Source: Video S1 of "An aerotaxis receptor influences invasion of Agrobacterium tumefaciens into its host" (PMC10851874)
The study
The authors delete atu1027, a gene predicted to encode a cytoplasmic chemoreceptor with a globin domain, in the plant pathogen A. tumefaciens C58, and compare wild type, mutant and complemented strains in tests of motility, response to air, biofilm formation and plant infection.

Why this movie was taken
It is the wild-type C58 film of a set of three, one per strain. Mid-log cells were suspended in chemotaxis buffer with 14.6 mM sucrose as energy source. A small drop (2 or 3 µl; the paper gives both) was placed on a coverslip and inverted over an excavated slide, so that air surrounded the drop. Bacteria near the drop's edge were viewed by optical microscopy at 1000× magnification. Single greyscale panel, no fluorescent marker, no labels, clock or scale bar. The paper's still photographs were taken at 5, 10 and 15 min; the movie's own start time, duration and frame interval are not stated. Many frames are repeats (about 269 distinct of 3544).

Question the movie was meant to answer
How do wild-type cells move and distribute relative to the boundary between the suspension and the air over time, if they change at all?

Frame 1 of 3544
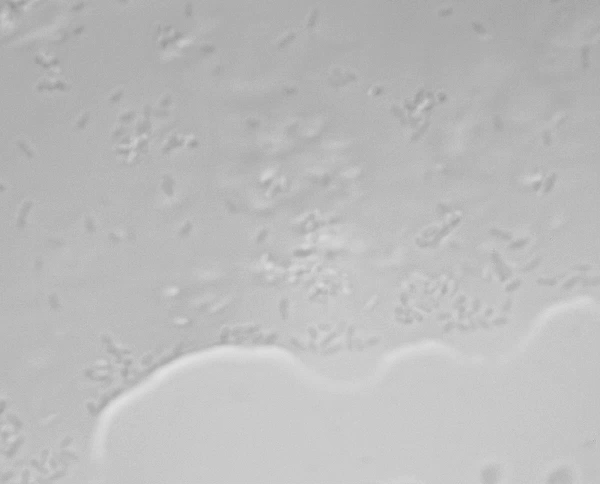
The system is a suspension of wild-type Agrobacterium tumefaciens, small rod-shaped soil bacteria that respire sucrose and swim with a few flagella. Respiration draws down oxygen inside the drop while air resupplies it at the edge, so a gradient probably forms there. In related bacteria, receptors sense oxygen, or its effect on metabolism, and signal through the kinase CheA and the regulator CheY to the flagellar motor, biasing swimming toward a preferred oxygen level. Atu1027, with its predicted haem-binding globin domain, may be one such sensor inside the cell; this strain still has it. The film asks whether cells with the intact system redistribute relative to the air.

The population is already uneven: single rods are scattered through the liquid, others sit in loose clumps of a few to dozens of cells, and several groups lie against or close to the scalloped meniscus, beyond which the smooth area is presumably air. There is no continuous band of cells along the boundary. Blurred cells lie at other depths, so local crowding is only roughly readable. One frame cannot show who is swimming, and because the start time is unknown, the edge groups could reflect aerotaxis, evaporation-driven flow, trapping at the surface or cell-to-cell adhesion.

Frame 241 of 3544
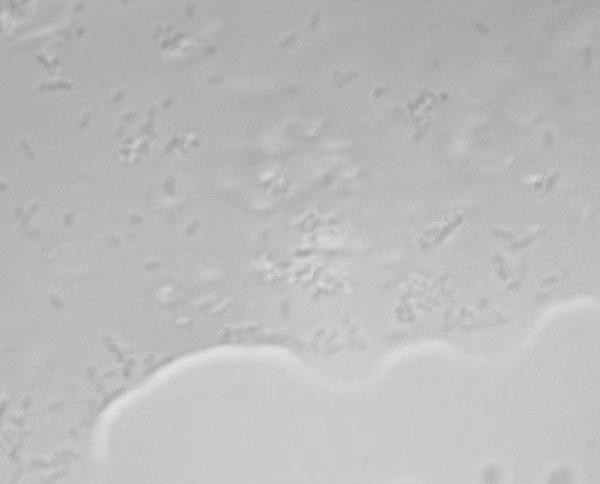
The population now separates into cells that stay put and cells that move. Most clumps away from the meniscus, and many single rods, keep their position and arrangement throughout, so they are probably stuck to the coverslip rather than suspended, as my first note implied; A. tumefaciens is known to attach by a polar polysaccharide adhesin (PMC4018554). One single rod left of the large central clump keeps its site but turns smoothly through about half a circle, always in the same sense. Such one-way turning is hard to get from Brownian motion and suggests a cell held at one point and driven by its flagella.

Other rods come and go: a lone rod far from the air disappears, small rods appear on the left, and most of the short row near the right-hand meniscus goes. The groups beside the air reshuffle; on the right, a row of rods, some smeared by movement, briefly follows the rising meniscus and then breaks up. Groups look fainter at the end, partly through defocus, and no band builds up. So far there is exchange of cells, without clear net movement toward or away from air.

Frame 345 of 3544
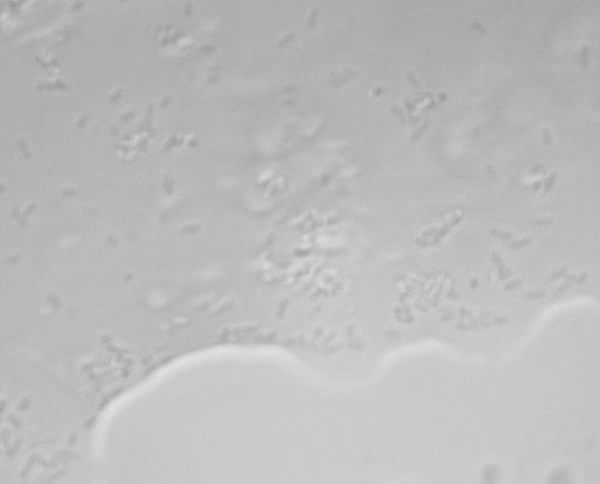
The wild-type cells keep exchanging between the liquid and the zone beside the air, and by the end of this interval a few more rods are visible at the edge. Near the right-hand meniscus, where one or two rods were visible, a loose group of several appears late. The group on the left shoulder of the meniscus also looks fuller. Focus shifts slightly at the same time, so some of these cells may have come into view rather than arrived, and the gain is too small and patchy to call aerotaxis.

Farther from the air, the large clumps keep their arrangement, which strengthens the idea that they are attached. Single rods still appear and disappear between them, and one leaves a small V-shaped group near the right-hand edge, so not every resting cell is firmly held. These moves probably combine swimming with diffusion. If receptor signalling is biasing them toward a preferred oxygen level, it has not yet produced a continuous band.

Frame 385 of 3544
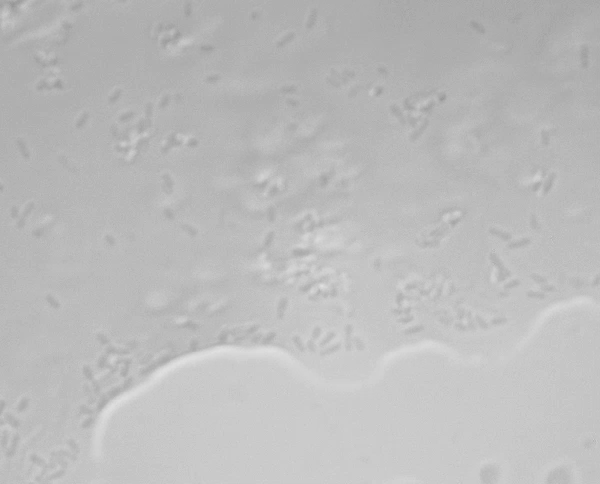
The wild-type cells continue to collect unevenly beside the air. On the left shoulder of the meniscus, rods appear step by step along the flank of the existing group and down the curve, so the cluster now hugs a longer stretch of boundary. Sharper focus accounts for some of this, because blurred cells were already there, but the stepwise filling suggests that some rods arrived and stayed. Near the right-hand meniscus the opposite happens: the loose group that had just appeared thins to a few rods although focus has improved, so that earlier gain was at least partly temporary.

Thin straight or curved streaks cross the liquid between the right-hand groups while their neighbours stay sharp. These are probably cells that swam several body lengths during one exposure; their differing directions argue against one shared flow. Farther out, single rods vanish and others appear, while the large clumps hold their places. Swimming cells therefore probably reach the edge often, and only some are retained. Oxygen sensing could lengthen their stay, but surface trapping, adhesion or evaporation-driven flow could produce the same local build-up. There is still no continuous band.

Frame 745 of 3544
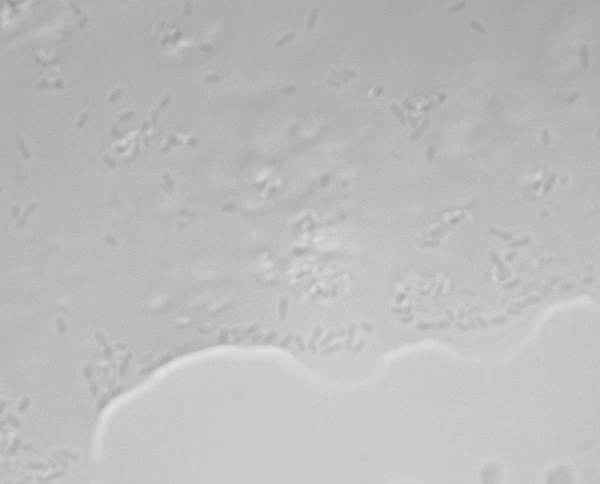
The wild-type cells again line the air side of the drop, though not everywhere. On the right, rods accumulate beside the loose cluster, and from about the middle of the interval the row lengthens until it follows the rising meniscus, where it is still present at the end. Part of its outer stretch is smeared along the boundary while neighbouring rods are sharp, so some of these cells are moving along the edge rather than resting there. Over the crown, a few added rods nearly join the edge group to the fan of cells in the dip. The left shoulder goes the other way: rods on its lower flank come and go, and that stretch ends sparser, so the extension I described there was not lasting.

Clumps farther out mostly hold, so whole-field drift is unlikely. Part of the right-hand row may come from the adjacent cluster, whose lower side thins. The row sits slightly back from the visible edge, which could mark a preferred oxygen level, but swimmers guided along a thinning liquid wedge, carried by evaporation-driven flow or held by adhesion would look similar.

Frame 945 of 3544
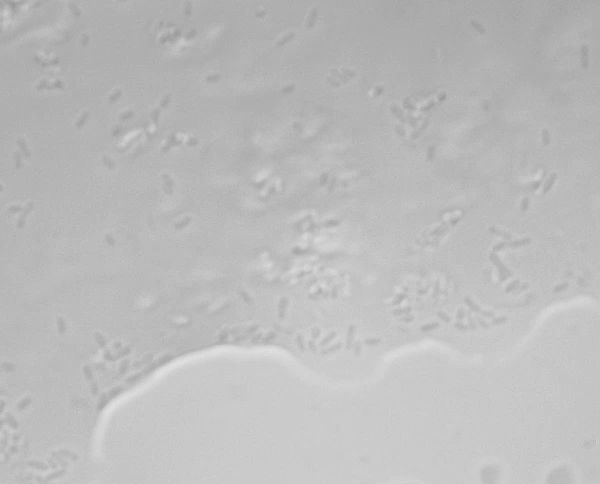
The wild-type cells near the air still turn over faster than they accumulate. The row along the right-hand rising meniscus shortens early, re-forms by mid-interval, then loses most of its outer stretch again, leaving a compact group of reoriented rods. These cells are held loosely, if at all. The left shoulder ends with a fuller line of rods against its flank, but this stretch has filled and emptied before.

Retention also happens farther from the air. One rod arrives beside a small clump near the right-hand side early on and stays there, while late arrivals bridge the nearby V-shaped pair and clump, and the rounded cluster behind the row fills in. Swimmers probably stop where they meet the glass or attached neighbours, perhaps through polar adhesion. Oxygen sensing could still bring them near the edge more often, but attachment away from the air shows that local crowding alone is not evidence of aerotaxis.

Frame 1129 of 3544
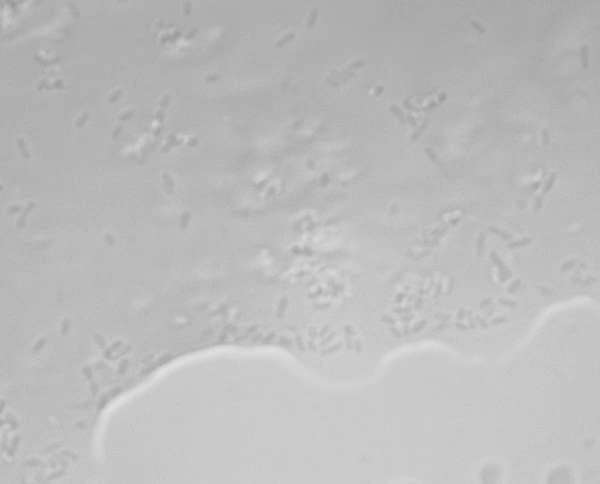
The wild-type cells keep reshuffling beside the air, and rods anchored by one end probably account for part of it. Below the upper right-hand clump, a single rod swings from nearly upright to oblique yet stays in place, as expected if one pole is stuck and the rest is free to be turned by flagella, flow or Brownian motion. Other contacts are weaker: the rod bridging the V-shaped pair and its neighbour swings aside and separates, and the rod I said had stayed beside a small right-hand clump leaves its place.

At the edge, rods briefly link that neighbour to the rising meniscus, then most of this chain disperses. Late on, cells close the gap between the crown group and the fan in the dip, and add to the underside of the rounded cluster, while the left shoulder thins. Several single rods farther out are gone, but defocus prevents counting them as migrants. Occupancy near the air may be rising locally; an oxygen-guided band is still not established.

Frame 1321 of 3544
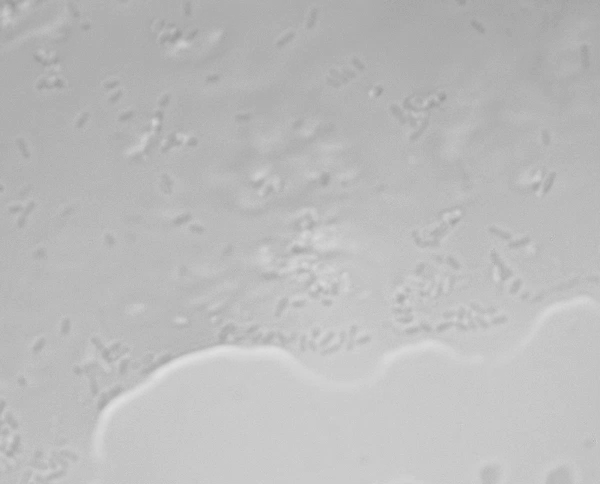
The wild-type cells now hold a more continuous, though still broken, line near the air. Early in the interval, rods close the gap between the underside of the rounded cluster and the right-hand row, and this inner stretch is mostly occupied to the end. At about the same time a few rods reach from the fan in the dip to the rounded cluster, but this link lasts only briefly. The outer end, along the rising meniscus, again fills and empties. The crown group and the fan now read as one strip. Some rods may simply have shifted from the rounded cluster, which looks looser, so this need not mean net arrival from the liquid.

Attachment farther out is weaker than I implied. The rod I described as anchored by one pole shifts and then disappears, and the lower lobe of the big central clump loosens as rods appear at its edge. Reversible contact with the glass would release cells this way. Aerotaxis could then favour cells remaining near air, but single rods still appear in the liquid, and flow or trapping in the thin wedge remains possible.

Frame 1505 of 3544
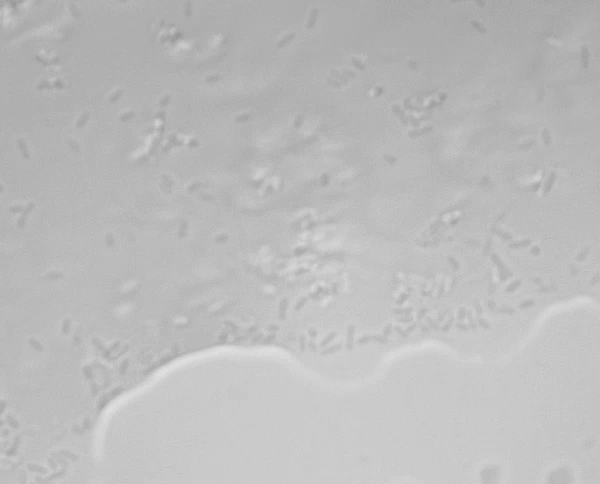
The wild-type cells twice extend their broken line beside the air. Before mid-interval, rods fill the space between the fan in the dip and the right-hand patch until a chain almost joins them. It opens again, and a new thin chain forms late from the fan outward; a small gap remains beside the crown group. The right-hand row becomes looser and many of its rods now stand at steeper angles to the boundary, while a few more appear toward the rising meniscus. These stretches have emptied before, and the chains may include cells shifted from their neighbours.

In the liquid, the rod left of the central clump that turned at its site earlier in the film has a partner lying almost end to end. The pair folds into a V and then separates: the partner leaves, while the first rod keeps turning in its usual sense and ends nearly upright at its site. Contact between these two cells is therefore weak, whereas the turning rod's hold on the glass lasts. Single rods still appear there, so the liquid is not visibly depleted. Repeated encounters plus temporary retention fit the pattern; oxygen sensing may add bias, but flow and trapping are not excluded.

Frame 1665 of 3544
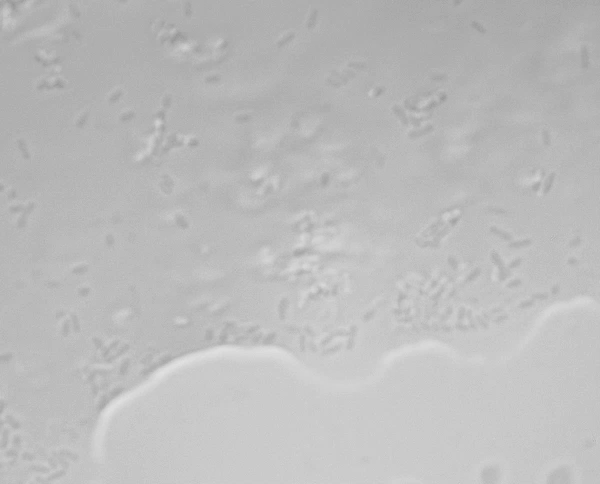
The wild-type cells break the thin chain that had almost closed the line beside the air, yet crowd more densely just behind it. The chain between the fan in the dip and the right-hand row is gone early in the interval, so those rods were only passing or briefly held. The rounded cluster fills its loose centre in steps and by the end merges with the row into one patch, some of it probably by rearrangement of cells already there. Toward the rising meniscus, rods gather into a short line late on, then partly thin again.

Farther out, a temporary string of rods loses its end members, while two rods in its middle stay put. Several single rods vanish from the central liquid, and a small group forms just outside the left shoulder. Contact with resting neighbours or the glass probably slows departure in patches. Oxygen-biased swimming could supply these cells, but a uniform band at a preferred oxygen level is not forming here.

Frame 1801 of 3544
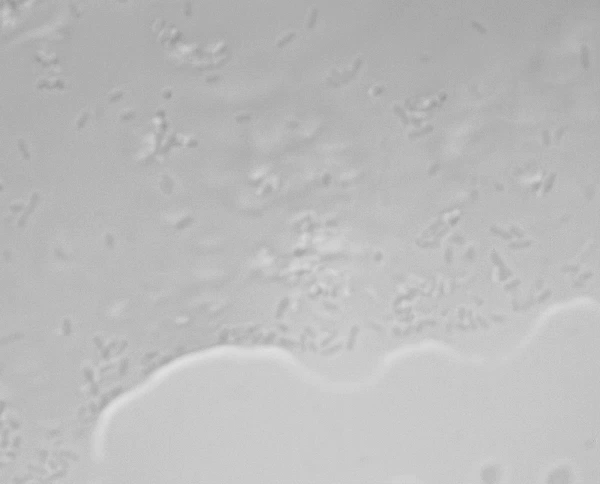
The wild-type cells loosen the patch behind the air boundary that had just merged. By mid-interval a gap opens between the rounded cluster and the row below it, and the cluster ends with an open centre, so the merger I described was only a passing arrangement. Along the rising meniscus, rods first smear into a long streak beside the edge while their neighbours stay sharp, as if cells were moving along the boundary during one exposure. They then thin, and at the end a few others curve from the row toward the slope. The small group outside the left shoulder also breaks up early, leaving one rod there.

Some released cells may not go far: a small group now sits between the rounded cluster and the elongated clump just behind it, where earlier only one or two rods came and went. Another rod joins the near end-to-end pair farther right, and several new rods appear in the liquid there, while the large clumps hold. Short-lived contact with glass or neighbours, broken by swimming, fits this two-way exchange. Oxygen sensing could still bias it, but there is no steady inward build-up.

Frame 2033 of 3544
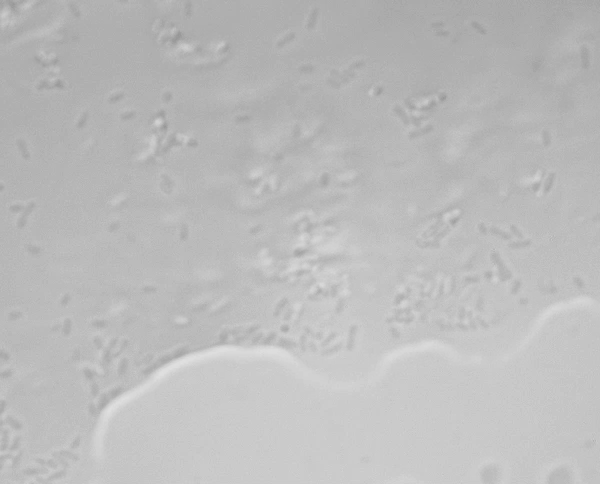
The wild-type cells keep trading places behind the air boundary, and the space between the rounded cluster and its right-hand neighbours shows how brief many stays are. The small group just behind the cluster, which I suggested might be released cells that had not gone far, breaks up almost at once, so it is no evidence of local retention. Other rods later form a loose bridge from the cluster toward the oblique pair on its right, then thin out to a few.

The cluster's centre opens and refills, and it ends joined with the row below as a compact patch, while the row's outer stretch toward the rising meniscus empties again. Farther from the air, a rod extends the near end-to-end chain and the large clumps hold. Swimmers stopping briefly against glass or neighbours would explain this. Patches recur in the same places, so cells may be favoured there by oxygen, surface or flow, but no continuous band has formed.

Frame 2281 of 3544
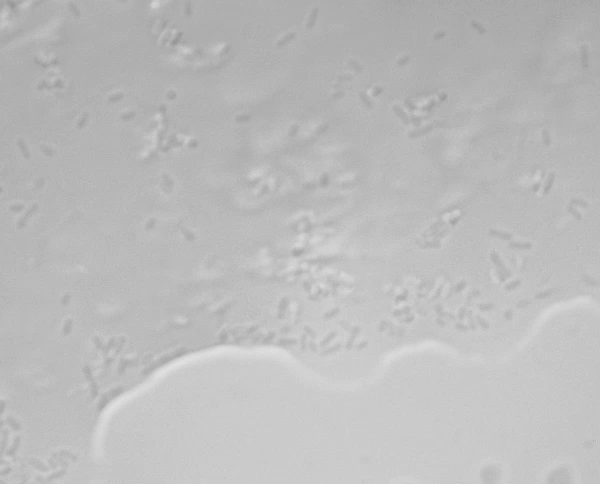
The wild-type cells nearest the air again extend and shorten their row on the right, while a few contacts elsewhere last longer. By mid-interval the row reaches well along the rising meniscus, then pulls back; at the end a new, widely spaced line of rods lies there, so this outer stretch remains a place of brief stops. One rod settles behind the dip by mid-interval and holds its place to the end, and the fan below it ends slightly fuller, without joining the right-hand patch.

Farther out, the near end-to-end chain loses its outer rods by mid-interval and keeps an inner pair, so the growth I reported was temporary. Several single rods behind the left shoulder are gone, but others appear deeper in the liquid, and loss from the focal plane could explain some disappearances. Most contacts are thus probably weak and reversible. Oxygen sensing could bias where swimmers pause, but there is still no continuous band.

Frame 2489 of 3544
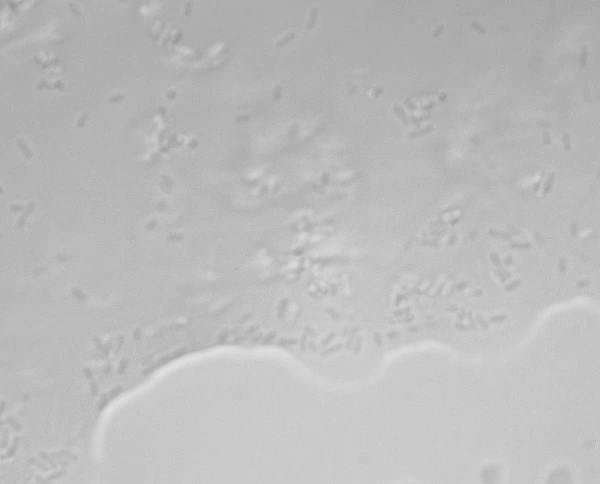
The wild-type cells again occupy and abandon the zone beside the air in pieces. The right-hand row first packs more densely under the rounded cluster and the two nearly join. By mid-interval it shortens, and it ends as a compact group separated from the cluster by a thin stretch. The widely spaced outer line I described is gone. Late on, a few rods partly bridge the gap toward the fan in the dip, and a short chain appears behind the left side of the crown, too new to count as retained.

Farther out, the V-shaped pair near the right-hand edge is lost, while other rods appear between the near end-to-end pair and the air. The elongated clump gains rods at both ends, then sheds most within a frame or two. Large clumps hold. Weak, reversible contact still explains this best; oxygen sensing may supply cells to the edge, but no continuous band forms.

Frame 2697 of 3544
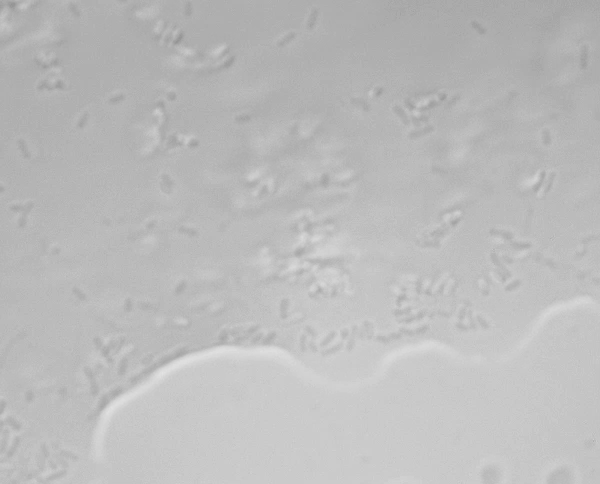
The turning rod in the liquid left of the large central clump goes round again: view by view it turns through roughly half a circle, from lying level to upright and on past level, while staying within about a cell length of its site. It turns in the same sense as early in the film, with small steps between views, so a driven motion is more likely than Brownian turning. A cell tethered by one pole or by a flagellum and pushed round by its flagellar motors would do this.

Other stays differ. The rod that settled behind the dip tilts, fades and leaves in the first half of the interval, so even a long stop can end, whereas an upright rod beside it, nearer the crown, keeps the place it has held from the start. Another rod stops behind the crown by mid-interval and remains. The chain behind the left of the crown largely disappears, and the elongated clump loses rods early. The left shoulder and outer right-hand row fill briefly, then thin. A few rods lie in the gap between the fan and the right-hand patch from early on and nearly bridge it at the end. Retention thus varies among cells both near and away from air, so oxygen-guided accumulation remains unproven.

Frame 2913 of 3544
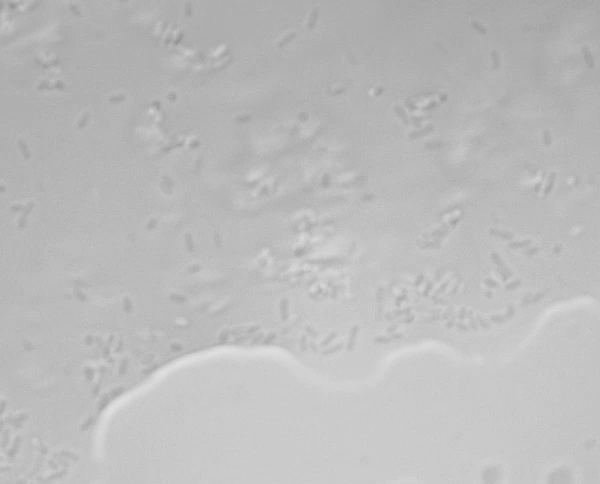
The wild-type cells extend their right-hand row step by step, this time without the usual pull-back within the interval. Rods fill in loosely from the compact group toward the rising meniscus, and by the end one or two more lie close to its slope. The rounded cluster also looks fuller, and an upright rod appears at its left side at the end. Meanwhile the near-bridge to the fan in the dip opens again and the fan loses its right-hand rods, so some of the row's gain may be local transfer. The left shoulder ends more crowded.

Farther out, the presumed tethered rod turns on past upright, then stalls and ends upright close to its site, so its drive is not steady. The upright rod nearest the crown, behind the dip, also remains. The elongated clump briefly gains rods that leave again, while new singles appear in the liquid. Oxygen sensing could favour the edge, but this outer stretch has emptied repeatedly, and no continuous band forms.

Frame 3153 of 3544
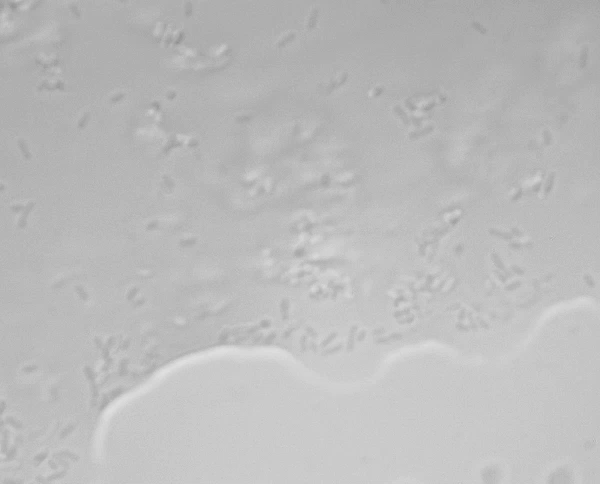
The wild-type cells give up the outer part of their right-hand row, so the lack of pull-back I noted last time was only a delay. Rods first form a clear line up toward the rising meniscus, then the row breaks apart from the rounded cluster by mid-interval. By the end little remains but a compact group and a few faint rods.

The middle of the boundary does the reverse: late on, rods close the space between the crown group and the fan, and others extend the fan toward the right-hand patch, though a gap remains. The left shoulder's flank also looks fuller. This shift among sites argues against a simple edge-wide increase.

Farther out, the presumed tethered rod swings back, looks shortened for a while, as if one end had lifted from the glass, then turns on in its usual sense and ends level at its site. The upright rod behind the dip stays, while another rod settles beside the oblique pair near the right edge. Attachment at one point fits the turning rod, and reversible contact fits the rest; oxygen sensing may bias arrivals, but no continuous band forms.

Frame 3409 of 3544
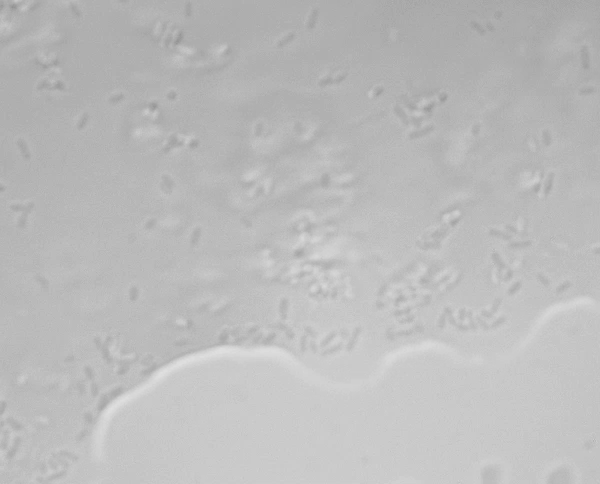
The wild-type cells shift back toward the right-hand edge, reversing the loss I described last time. The row there fills early, shrinks to a compact group by mid-interval, then lengthens late toward the rising meniscus. It ends with steeply angled rods and two singles farther out. The rounded cluster also broadens late and gains rods beneath it. The fan has lost the rods that reached toward this patch, so some gain may be local transfer, and the left shoulder thins.

The rod that settled beside the oblique pair stays until nearly mid-interval and then leaves, and rods later occupy almost the same place again. A site can thus be reused although its occupants change. By contrast, the upright rod behind the dip remains, and the presumed tethered rod turns about a third of a circle, from level to just past upright, at its site and in its usual sense. New singles still appear far from air. Swimming with reversible adhesion or trapping probably explains the turnover; oxygen sensing may bias it, but no continuous band forms.

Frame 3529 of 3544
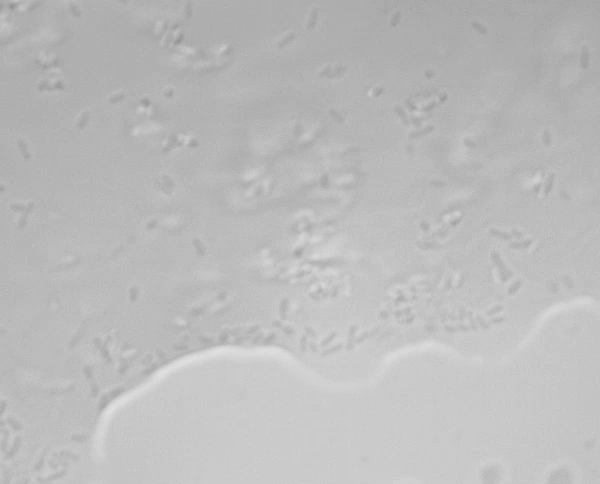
The wild-type cells end the film still redistributing along the air side. The rounded cluster contracts early, broadens again, then becomes more compact, leaving a gap to the pair of rods on its right. The row beneath it fills until it nearly meets the cluster, then finishes sparser. Late on, rods reach from the fan toward this patch and others extend the crown group's left side toward the shoulder, so the edge holds a longer but still broken line. Both additions are too new to count as retained.

Farther out, the presumed tethered rod turns more than a third of a circle, through level, again in its usual sense and near its site. The upright rod behind the dip remains, and the elongated clump gains a rod late. New singles in the liquid show that cells are not simply draining toward the air.

The film thus supports patchy, mostly reversible occupancy near air by swimming cells. Oxygen-biased swimming could contribute, but adhesion, flow and trapping remain alternatives; this strain alone cannot show whether Atu1027 matters.

